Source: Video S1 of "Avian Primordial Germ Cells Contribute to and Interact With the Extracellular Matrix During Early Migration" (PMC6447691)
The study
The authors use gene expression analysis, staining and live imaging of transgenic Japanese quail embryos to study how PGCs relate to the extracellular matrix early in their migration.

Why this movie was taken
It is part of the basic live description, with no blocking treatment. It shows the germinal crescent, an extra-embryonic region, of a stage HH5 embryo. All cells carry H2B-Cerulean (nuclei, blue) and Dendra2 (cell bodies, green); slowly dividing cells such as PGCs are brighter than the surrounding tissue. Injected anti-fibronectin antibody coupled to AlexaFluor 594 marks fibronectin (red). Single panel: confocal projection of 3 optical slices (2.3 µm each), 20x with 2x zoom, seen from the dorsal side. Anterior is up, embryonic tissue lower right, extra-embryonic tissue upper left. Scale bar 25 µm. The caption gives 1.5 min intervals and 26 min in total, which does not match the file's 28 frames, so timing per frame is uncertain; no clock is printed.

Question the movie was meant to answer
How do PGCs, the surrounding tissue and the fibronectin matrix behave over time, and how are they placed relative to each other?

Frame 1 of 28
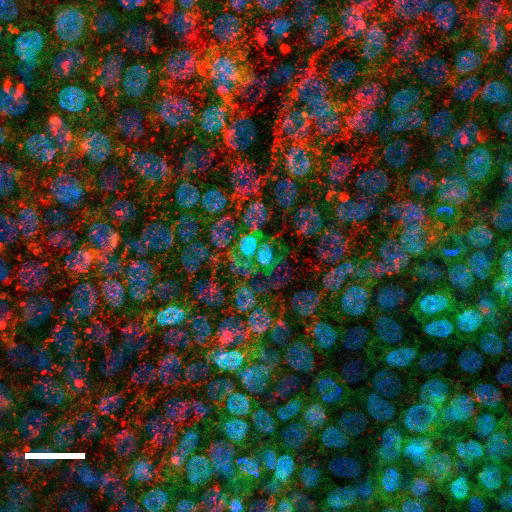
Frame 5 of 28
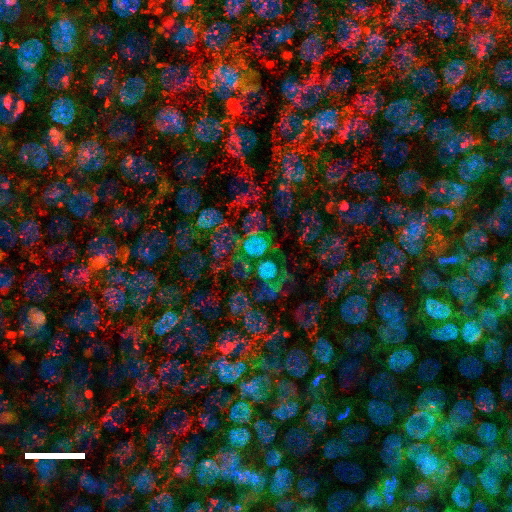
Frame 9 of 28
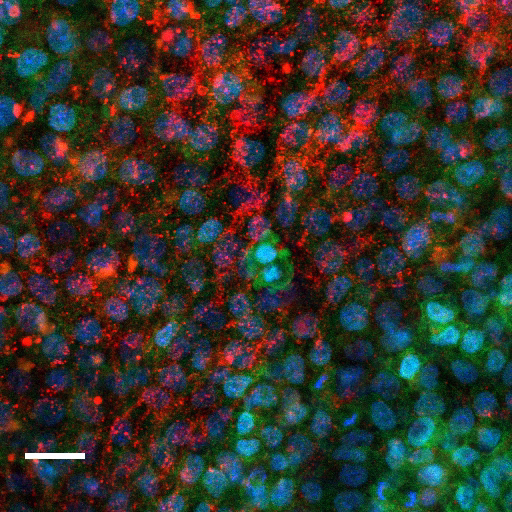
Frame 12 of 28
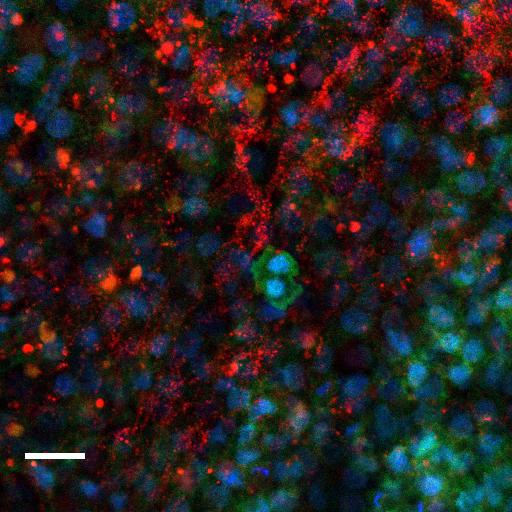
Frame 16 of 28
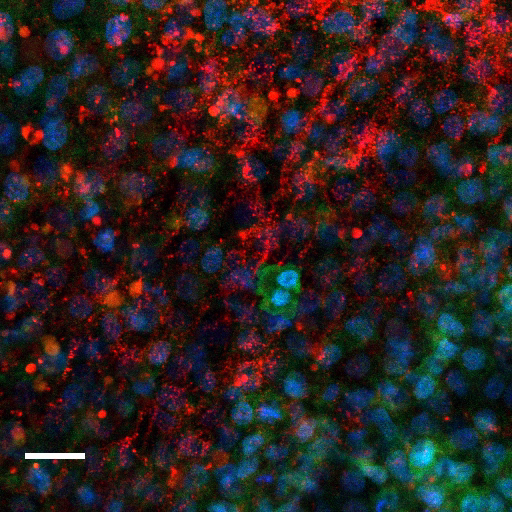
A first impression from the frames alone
The PGC pair stays in the optical slab while much of the surrounding cell layer leaves it, which may indicate relative movement in depth. Frames: early on, many large oval nuclei carrying fibronectin puncta are sharp around the pair. By frames 17-18 and 23-28 many have blurred or faded, and smaller, compact or angular nuclei with bright H2B are conspicuous anteriorly. The pair keeps a clear outline and two resolved nuclei throughout, although it also dims. Fine signal fades over several frames and then recovers, as if tissue repeatedly drifted out of a thin slab and was refocused. Established: PGCs leave the epiblast for the space beneath it, and the slab is only three 2.3 µm slices. Inference: the pair may move ventrally relative to the epiblast, or the view may shift to a deeper layer while a tall pair spans both. The notes call this focus, but unequal loss of pair and neighbours could carry depth information. Brighter, slowly bleaching PGCs could also just remain visible longer.

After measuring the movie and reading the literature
Focus wobbles and sinks past germ cell pair
One bright germ cell pair stays visible while its neighbours fade mainly because the focal plane bobs about every six minutes and slowly shifts to another layer, so the movie does not show the pair itself moving in depth.

No z stack or stage record is available, so the direction of drift and the cause of the focus cycle cannot be tested. What follows concerns one germ cell pair in one movie.

The unequal fading is real. The pair keeps 79% of its nuclear signal, while the surrounding ring keeps 50% of its nuclear and 29% of its green signal. Early clipping flatters the pair's nuclei.

The main reason appears to be optical. Brightness rises and falls every six frames in all channels. Of 180 tracked nuclei, 131 dim in every trough and 16 brighten in every trough; of seven that brighten strongly through the movie, six are brighter in every trough. Nuclei that lose most at troughs also fade most over time (rho 0.68). Lamp fluctuation and bleaching cannot make nuclei brighten. A slab bobbing in depth, and drifting in the same direction as its troughs, can. Bleaching is added on top.

The pair lies between these groups. At the four successive troughs its cytoplasm changes by +0.083, -0.066, -0.128 and -0.227, while neighbouring green stays near -0.4. The slab therefore seems to start above the pair's centre and end below it. A pair travelling with the slab should show a constant response. Nine of 36 other long-tracked nuclei also persist with little cycle response, so persistence is not special to germ cells. Slower sinking by the pair is neither shown nor excluded.

Some results go the other way. Antiphase counts from the sine fit (13 of 194) do not exceed surrogate periods. Three long-tracked nuclei stayed bright although in phase. Only seven of 13 near-neutral nuclei shifted as the simple drift predicts.

Four of five other movies oscillate, every 5.0-5.6 minutes; the fifth is too short. Matching Figure 10 to frames by eye gives about 0.96 minutes per frame here, or 5.8 minutes per cycle. Equipment such as heating is a likely but unproven cause; tissue pulsation remains possible. Bright cells respond less than dim ones in Video 6, not in Video 4, and Video 7 has too few.

Figure 10 shows the fading without comment; the passages read do not mention depth or focus. The nearest opened paper shows temperature-linked focus drift in yeast imaging. Three germ-cell searches, read as titles and abstracts, gave no report of sinking at this stage. The finding is best treated as a caution: visibility changes here should not be read as biology without the z stacks.

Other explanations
1. The pair moves ventrally relative to neighbours, keeping up with the slab. For: it stays in view. Against: its trough response changes from +0.083 to -0.227 instead of staying constant (one pair, four troughs); 9 of 36 other long tracks also persist. As main cause 0.04; a small, slower added movement is not excluded, 0.1.
2. Bleaching or brightness alone. For: strong overall decline (median green to 0.32), early H2B clipping, and bright-green cells respond less in the main movie and Video 6. Against: 7 strong brighteners, 6 of them brighter in every trough; dim nuclei that persist. As sole cause 0.05; a contribution is near certain.
3. Lamp or detector fluctuation. Against: nuclei brighter in troughs, and the same large nuclei return at peaks. 0.02.
4. Tissue pulsation of 5-6 min moving layers through a fixed slab. For: cannot be separated from stage motion. Against: very regular in the main movie and similar period in four other recordings. 0.2 as source of the cycle; not a germ-cell-specific movement.

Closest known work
Nearest opened for the optical cause: PMC5943362, which says thermal drift defocuses live imaging and shows that letting chamber temperature vary by 3 °C moved the required stage position by 40 µm over 24 h. Same: axial drift in live imaging linked to temperature. Differs: yeast, slow drift, no ~6 min cycle. Left as new: only that these particular movies carry such a cycle, with its cause unproven; not a biological novelty.
PMC6447691 (opened): the source; same movie, shape change and tissue flow, no depth analysis in passages read.
PMC7286689 (opened): quail transgenesis; PGCs in the germinal crescent later entering blood; no depth imaging.
PMC11939039 (opened): no passage matched avian or chick.
PMC13336770, PMC10022679 (search openings only): focus drift on temperature shift; axial drift correction.

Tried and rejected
First pair track locked onto a neighbour in early frames; rerun with a corrected start. A full-resolution object analysis returned nothing; replaced by checks. Percentile analysis is biased by rank selection, not used as proof. Antiphase count and slope correlation from the sine fit failed the surrogate check, so replaced by the model-free peak/trough comparison. Early/late test on neutral objects was inconclusive (7 of 13). Video 4 showed no bright/dim difference (n=2). Free period search in other movies gave 3.25-3.75 frames in most channels, 13.75 in Video 7 blue.

